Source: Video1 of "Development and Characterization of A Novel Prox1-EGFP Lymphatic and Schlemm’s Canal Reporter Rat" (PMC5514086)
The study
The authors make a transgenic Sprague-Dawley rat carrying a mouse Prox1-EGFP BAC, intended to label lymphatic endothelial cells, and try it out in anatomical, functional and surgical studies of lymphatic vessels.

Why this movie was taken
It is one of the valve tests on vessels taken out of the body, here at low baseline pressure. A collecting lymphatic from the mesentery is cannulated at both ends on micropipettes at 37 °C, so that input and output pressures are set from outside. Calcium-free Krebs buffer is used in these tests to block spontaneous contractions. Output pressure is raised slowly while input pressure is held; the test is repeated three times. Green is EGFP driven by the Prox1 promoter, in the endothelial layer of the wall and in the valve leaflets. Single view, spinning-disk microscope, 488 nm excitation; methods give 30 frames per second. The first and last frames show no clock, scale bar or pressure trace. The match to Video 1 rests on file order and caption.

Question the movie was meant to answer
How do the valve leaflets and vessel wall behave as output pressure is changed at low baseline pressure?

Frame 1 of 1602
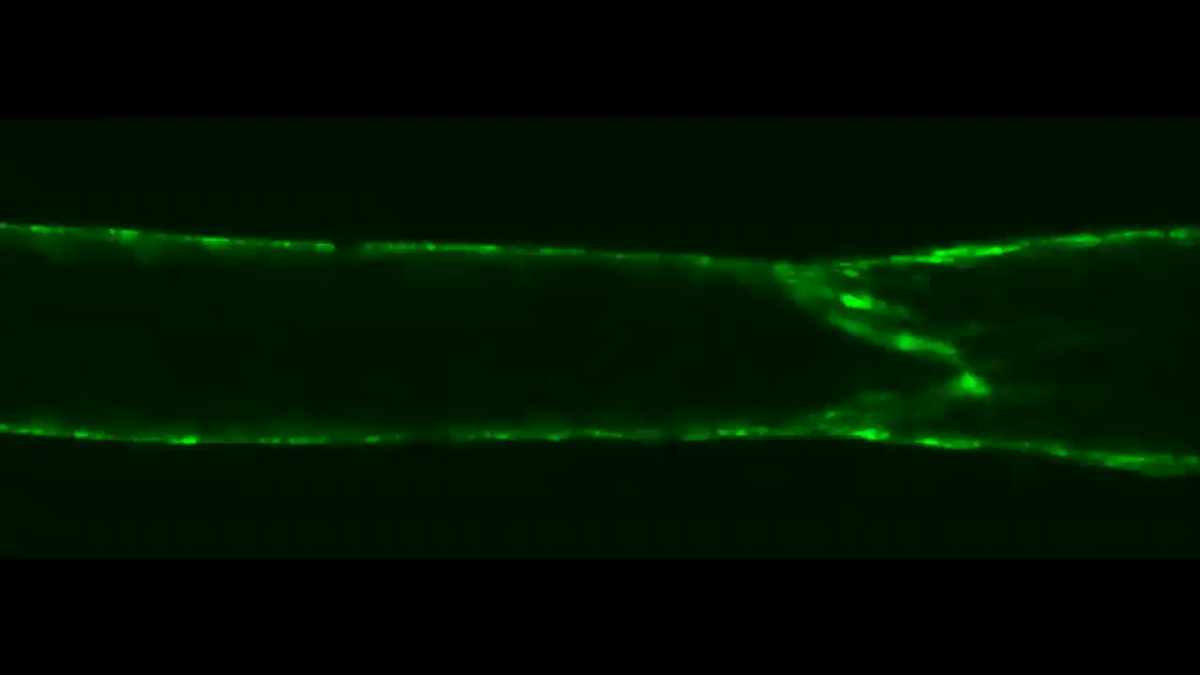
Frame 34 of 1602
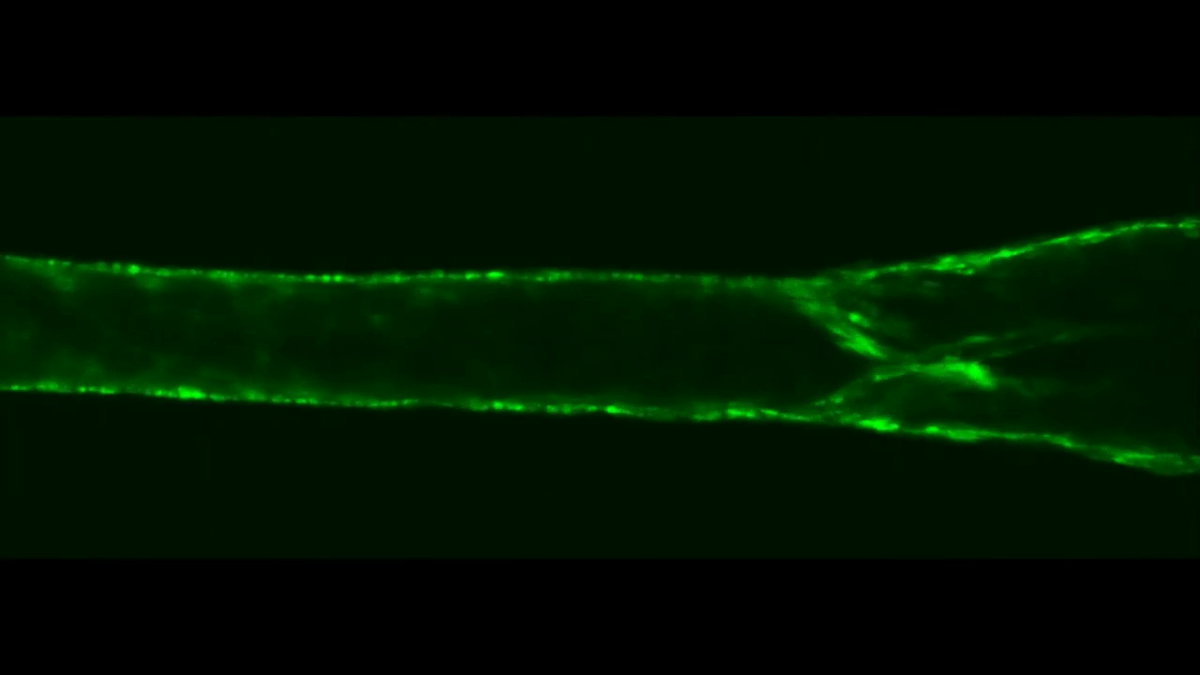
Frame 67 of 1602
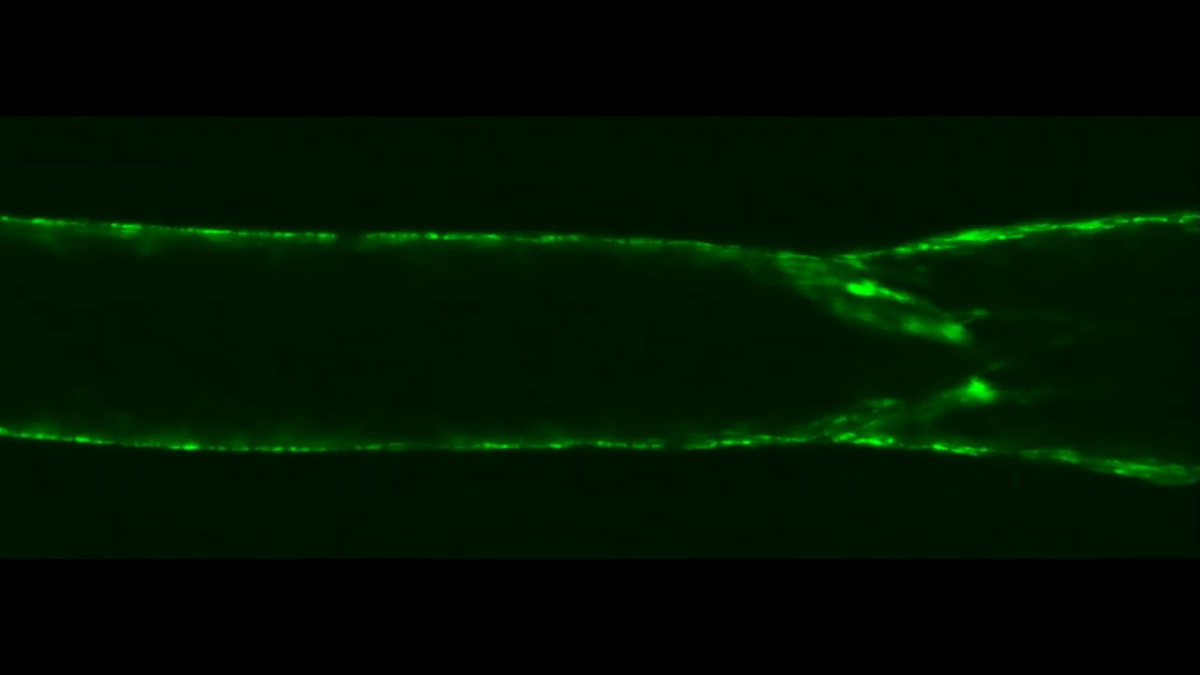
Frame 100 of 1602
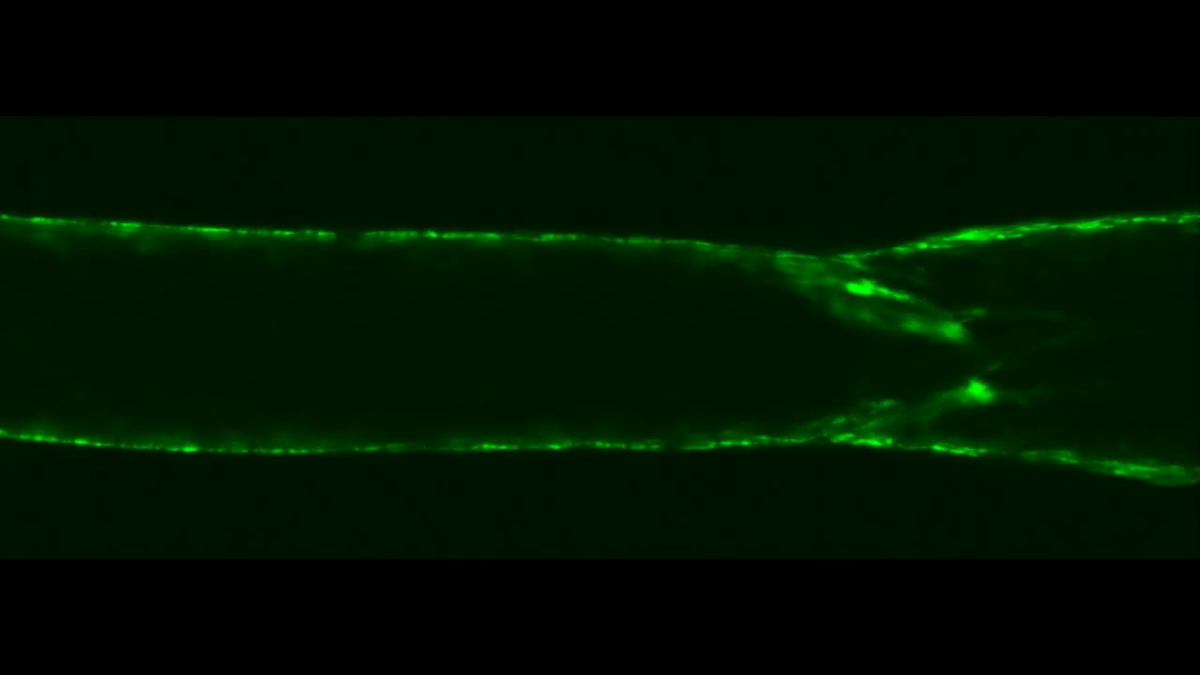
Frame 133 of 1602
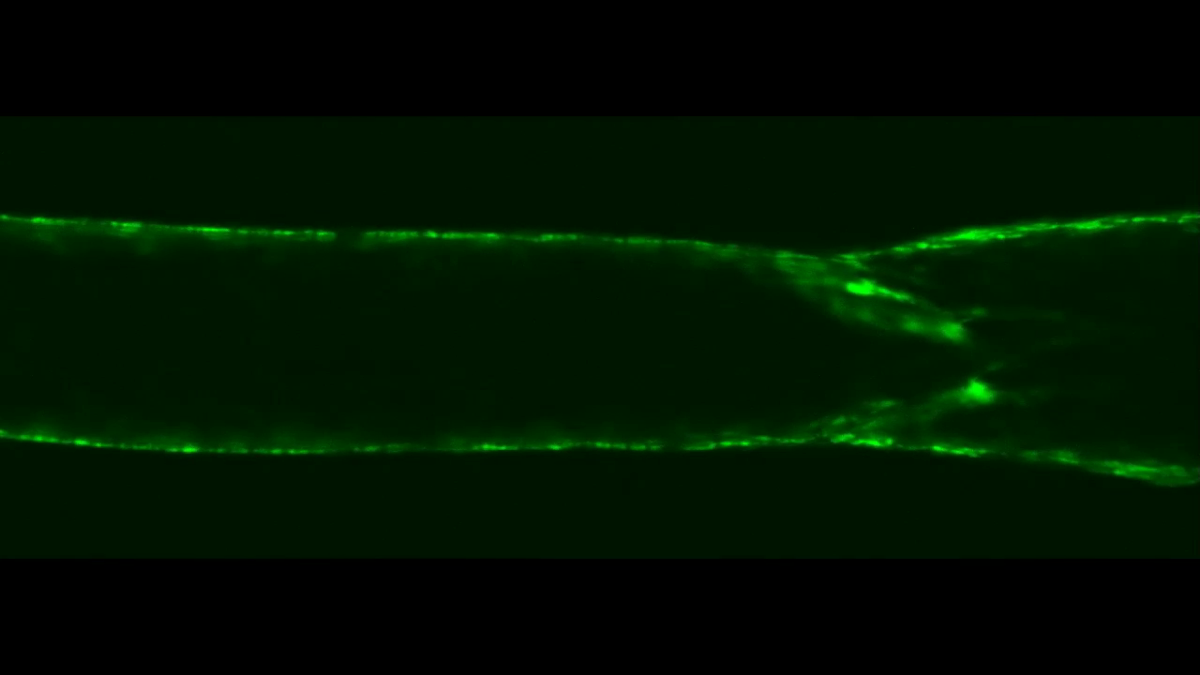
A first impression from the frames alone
Beat intervals shorten progressively within each valve state and reset to a long pause at the switch. Seen: the intervals between successive contractions, from the notes and the kymograph, are about 5.5, 4.4, 4.3 and 3.6 s while the valve rests open. They then jump to about 6.1 s at the switch and fall again to 5.2, 4.7 and 4.6 s while it rests closed. The summary set aside the early 5.5 s interval as an exception, but it fits a repeated pattern of a pause followed by acceleration. Established: lymphatic pacemaking depends on pressure and on how fast pressure changes. Inference: the muscle may respond to a step fall in filling pressure with a transient pause and then adapt, so the slower closed-state rate may be partly a recovery curve and not a fixed new rate. The first run could be the tail of an adjustment made before recording began. Two short runs could still show this order by chance.

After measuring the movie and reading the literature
Lymph vessel beats slow after pressure drop
When pressure inside one isolated, beating rat lymph vessel was dropped, the next beat came late and the following three intervals shortened, but this order could be chance, did not follow when pressure was raised again, and is already plotted with its pressure record in the paper's supplement.

What counts against the finding comes first. It rests on one vessel, 12 contractions and two switches. The claimed pause-then-acceleration follows 1 of 2 switches. The low-pressure run shortens over four intervals and then lengthens, and the first run has no recorded step before it. Repeated steps with 20 beats each would be needed and cannot be obtained from these files; the other two movies contain no contractions.

The experiment also differs from the background given. The supplement's page 6 assigns Video 1 to a spontaneously contracting vessel during a pressure step, and prints the pressures and diameter. The closure tests are Videos 2 and 3. The movie's minima match the printed trace linearly and show that it runs at about 23.7 frames per real second.

The reader's interval values are accurate at 30 fps. In real time they are 6.7, 5.6, 5.4 and 4.5 s; 7.8 s, beginning with the beat during which both end pressures fell; then 6.6, 6.0, 5.8 and 6.4 s; and, after pressure returned, 4.9 and 5.0 s. All seven wall positions agree. The frames the reader saw ended before that return.

Lower pressure accompanies slower beating: 5 low-pressure intervals average 6.5 s and 6 others 5.4 s. This is expected from Fig. 4C and from mouse vessels. Valve position probably follows pressure level too, since outflow exceeds inflow by about 0.4 cmH2O in both states and a wider vessel needs a larger gradient to close.

Whether a transient pause recovers on top of the lower rate is open. For it, the first post-fall interval is the longest, three then shorten, and logged pressure is flat; the paper describes a mirror transient when outflow pressure is raised. Against it, the four intervals after the switch beat show no significant trend (p = 0.375), and a nearly equal rest, 113 against 122 frames, occurs at steady high pressure. The combined p of 0.012 was chosen after seeing the data. I put the transient at about 40%. Its cause in the muscle is untested.

The nearest opened work is the source paper, which plots the whole sequence without discussing it. PMC12632312 steps pressure down but gives average rates in the passages read. What remains new is a description of one interval series, so interest is low.

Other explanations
1. Lower steady rate at low pressure plus ordinary beat-to-beat scatter (about 55%, as favoured part of the explanation above). For: Fig. 4C; Fig. 4B shows irregular baseline intervals; standard deviation about 0.8 s in each pressure state. Against: ordered decline over four intervals.

2. General rule 'pause then acceleration in each valve state' (under 5%). Against: absent at 1 of 2 switches; last closed-state interval lengthens. Valve state is better explained by pressure level: page 8 says a more expanded vessel needs a larger gradient to close, and the gradient is about 0.4 cmH2O in both states.

3. Continuous pressure drift (under 3%). Against: flat plateaus in the log.

4. First run as the tail of an earlier adjustment: cannot tell. The log starts in the first contraction and is flat until the step.

5. Playback or splice artefact (under 3%). Against: linear match to the logged trace. Unexplained: re-dilation and reopening at about frame 1356 map about 2 s before the printed pressure rise; the printed diameter trace also recovers before that rise.

6. Contraction lasting longer: explains a minority. Time from onset to 90% relaxed is 62 frames after the fall against 52 in the preceding interval, so about 10 of 77 frames; the rest is resting time (122 against 55).

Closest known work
Nearest opened: PMC5514086 (source). Same recording and pressure log are plotted; it also reports the opposite-direction transient after raised Pout. Left as new: only a numerical description of the interval order after one fall.

PMC12632312 (passages read): mouse popliteal lymphatics, equal Pin and Pout stepped down from 5 to 0.5 cmH2O, about 2 min per level. Same: slower beating at lower pressure. Differs: species, equal pressures, average frequency; no interval-by-interval recovery in the passages read.

PMC6952455 (passages read): mouse vessels, frequency rises with pressure steps over 2-3 min each. PMC7600536 (passages read): mouse vessels, raised upstream or downstream pressure increases frequency. Neither gives a downward-step transient in the passages read.

PMC12148206 (passages read): Pin and Pout steps and pacing direction; nothing on this transient in the passages read. PMC7763507, a review (passages read): general pressure sensitivity.

An earlier rate-sensitivity paper from the Davis group is recalled from memory only; searches 18, 21 and 30 did not return it and two guessed ids were unavailable.

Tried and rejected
Valve state as the driver: not supported, as both pressures step and the offset stays about 0.4 cmH2O. Longer contraction as the cause of the pause: about 10 of 77 frames by 90% relaxation, or about 5 by half-relaxation. Tracking position: intervals agree within 1.6 frames over seven positions. Change of wave direction: the outflow-side position (x = 380) leads and the far inflow-side position (x = 20) is last in 12 of 12 beats. Drift within the low-pressure state: pressures flat, but resting diameter creeps down slightly (66.2 to 65.5 tracked pixels at x = 150), not excluded as a companion of the interval change. A small relaxation shoulder near frame 1231 precedes the lengthened last interval; one event, not interpreted. Videos 2 and 3: no contractions, so no control.

